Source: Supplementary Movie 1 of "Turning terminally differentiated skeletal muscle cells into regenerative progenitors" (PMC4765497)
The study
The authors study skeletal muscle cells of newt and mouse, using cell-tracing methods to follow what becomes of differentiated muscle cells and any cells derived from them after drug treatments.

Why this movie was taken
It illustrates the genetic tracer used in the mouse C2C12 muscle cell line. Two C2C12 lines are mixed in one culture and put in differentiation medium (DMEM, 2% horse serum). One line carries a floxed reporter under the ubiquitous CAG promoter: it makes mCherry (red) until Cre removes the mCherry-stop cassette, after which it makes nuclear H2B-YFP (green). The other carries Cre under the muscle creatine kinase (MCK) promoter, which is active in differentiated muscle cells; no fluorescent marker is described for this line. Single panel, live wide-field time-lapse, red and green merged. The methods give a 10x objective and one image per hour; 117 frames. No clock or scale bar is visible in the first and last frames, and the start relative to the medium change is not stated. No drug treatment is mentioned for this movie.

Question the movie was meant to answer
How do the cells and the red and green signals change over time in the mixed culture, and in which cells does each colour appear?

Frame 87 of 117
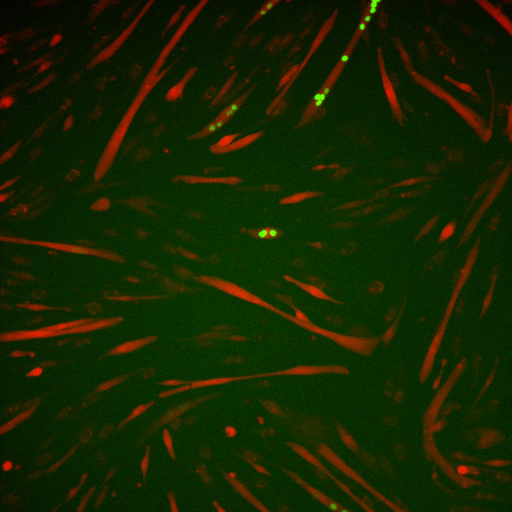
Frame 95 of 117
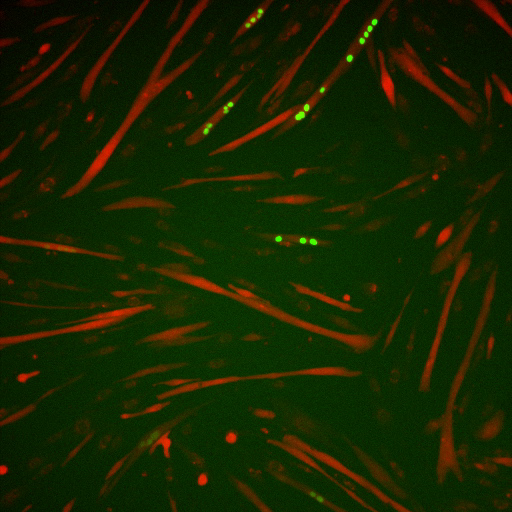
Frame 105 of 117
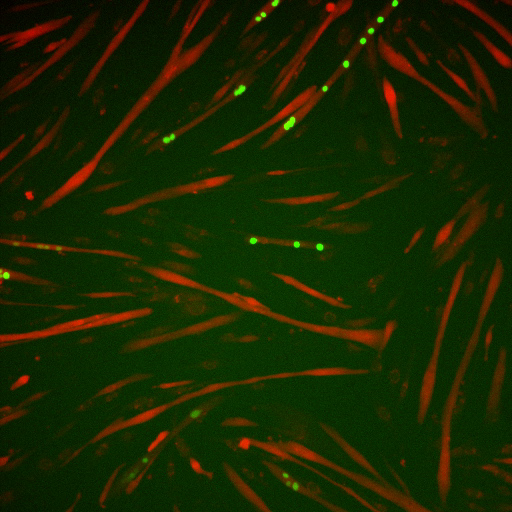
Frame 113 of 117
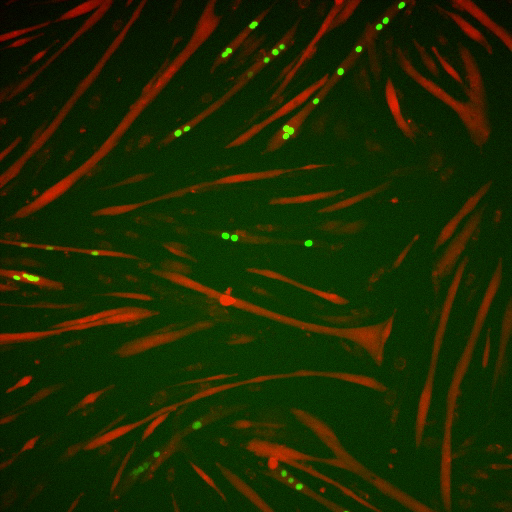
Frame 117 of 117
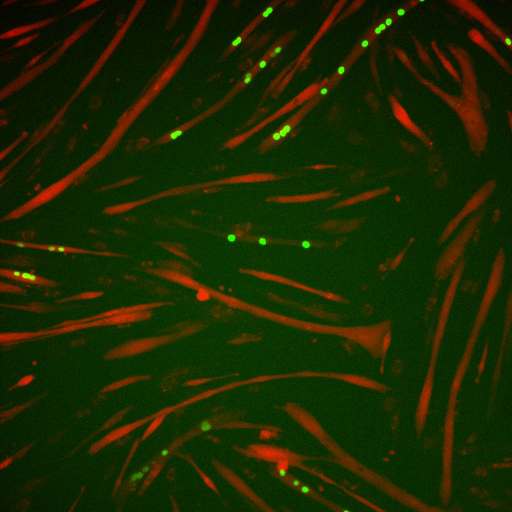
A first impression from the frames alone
Central switched myotube abruptly extends, spreads its nuclei and loses most visible mCherry, with no new labelled nuclei. Seen: the YFP-positive body is a short, compact, moderately mCherry-filled spindle at frames 83-90. By frame 93 its three nuclei lie in a file. The body then roughly doubles in length, and its mCherry falls close to that of the dim background cells through frame 117, while its nuclei stay very bright. It had been longer around frames 57-63, so its shape change is shortening followed by fast re-extension. Inference: (a) stretching and thinning lowers mCherry per area; (b) mCherry made before excision finally decays because most or all three nuclei recombined; (c) it fused with an unlabelled cell that diluted mCherry. The lack of a fourth YFP nucleus over about 24 h argues against (c), unless an added nucleus can't import H2B-YFP. This is the best single case of the label replacing mCherry, and it qualifies the summary's statement that YFP only adds to mCherry.

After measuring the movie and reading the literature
A muscle cell dims mainly because it stretches
One mouse muscle cell with three green-tagged nuclei looked as if it was losing its red protein, but its total red light did not fall: the same light was spread over a longer body, and a separate small red cell came to lie on it.

The first reader noticed one muscle cell with three green nuclei that lengthens late in the movie and seems to lose its red protein. The shape change is real. A loss of total red is not seen. Three things could not be tested: raw linear intensity, cell thickness, and the number of unlabelled nuclei. A lamp check was inconclusive, leaving room for a hidden drift of about 12%.

The cell is compact at frames 68-89 and had been longer at frames 62-65. From frames 88-90 it extends again and its nuclei move into a file, their span growing from about 20 pixels to 80-94 by frames 112-117. This takes over 20 hours, so 'abrupt' is too strong.

The reader's own deciding test was to integrate red over the whole cell. Over frames 62-89 the total varies by only 2.0% while length changes two-fold, with a slope of 0.01% per hour. After re-extension it is higher, not lower: 32-38 thousand units depending on the mask, against 29.5 thousand before. The excess has a visible source: a separate small red cell of about 5-8 thousand units arrives, touches at frames 91-94 and stays on the myotube as a distinct spot. The upper red density falls close to one over length.

Some measurements go against pure stretching. The median density falls less steeply (exponent -0.61). One late track declines by 0.55% per hour from a contaminated start. A volume estimate is 54% larger late, though it includes the passenger. Fusion with a colourless cell therefore stays possible. Against it, no fourth green nucleus appears, whereas in the one neighbouring fusion examined the incoming nucleus turned green within about 3-5 hours.

A weak residue remains: this cell gains no red while 26 unswitched tracks gain a median 1.2% per hour. But 2 of those 26 are also flat or falling, and of two other switched tubes one rose and one at the frame edge fell. That cannot establish that red production stopped.

The source paper reports dual-colour myotubes and attributes them to unconverted reporter copies; the figures opened do not follow this cell. A similar reporter mouse gives the same explanation, and spreading of clustered nuclei is described in Drosophila muscle. Movie 2 cannot test the claim. This is an ordinary shape change in one cell, and should not be cited as the label replacing mCherry.

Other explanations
(b) mCherry decay as cause of the dimming (about 8%). Against: no fall in the total for 27 h (f62-89), starting about 9 h after first faint YFP (f52-53), nor at f95-108. For: a left-edge switched tube fell from 91k (f92) to 60k (f110) and 66k (f116), but is cut or merged at the edge; lamp rise could hide about 12%. A weaker form survives: this cell gains no red (-0.15 +- 0.08 %/h, f59-91) while 26 unswitched tracks gain a median 1.2 %/h; 2 of 26 are at or below zero, so the cell is near the bottom but not outside their range. Another switched tube rose from 40.9k to 55.5k (f78-98).
(c) Fusion with a colourless cell (about 9%). For: constant sum with larger area, and a volume proxy 54% larger late (4,960 to 7,660), though the passenger is included and the proxy assumes a round cross-section. Against: 0 new YFP nuclei in about 24 h; in a neighbouring tube (1 of 1 fusion examined) an incoming red spindle's nucleus is faint YFP about 3-5 h after merging and bright by f116.
(d) Focus or illumination step at f90-93 (about 2%): no global jump; the big scaling jump is f44-45.
(e) Fusion with the small red cell (about 1% as the cause): it stays distinct to f117, and would add red.

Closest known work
Nearest opened: PMC6013246 (passages): after fusion, myonuclei cluster, split and spread along the cell. Same nuclear behaviour; differs in being Drosophila muscle and modelling, with no fluorescence dilution.
PMC3434021 (passages): mCherry-to-eGFP Cre reporter under CAGGS; double-positive cells explained by incomplete recombination of several copies. Same reporter logic; mouse tissue, no time course of a syncytium.
PMC4765497 (source, passages): reports dual-colour myotubes, not their red over time.
PMC3458011 and PMC7204059 (passages): Cre-activated nuclear labels; nothing found on mCherry persistence or stretching.
PMC2543113 (search opening only): zebrafish muscle elongation by time-lapse.
PMC3482321 and PMC3410389: nuclear movement in developing myotubes, not in the open collection, not tested.
Left as new: only a single measured example in which the switched cell's red total stays flat while its shape changes.

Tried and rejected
Threshold masks merge the cell with neighbours at f56-59, f64, f79 and f90-94; those totals were not used. Integrated YFP rejected because of clipping. Volume proxy is unreliable once the passenger cell bulges the outline, but goes against pure stretching and is reported. Lamp control from dim cells and background gave opposite trends and is inconclusive. Display-gamma test is only a consistency check. A passenger-free late total could not be separated; its size is taken from before contact. Movie 2 viewed as a contact sheet only.

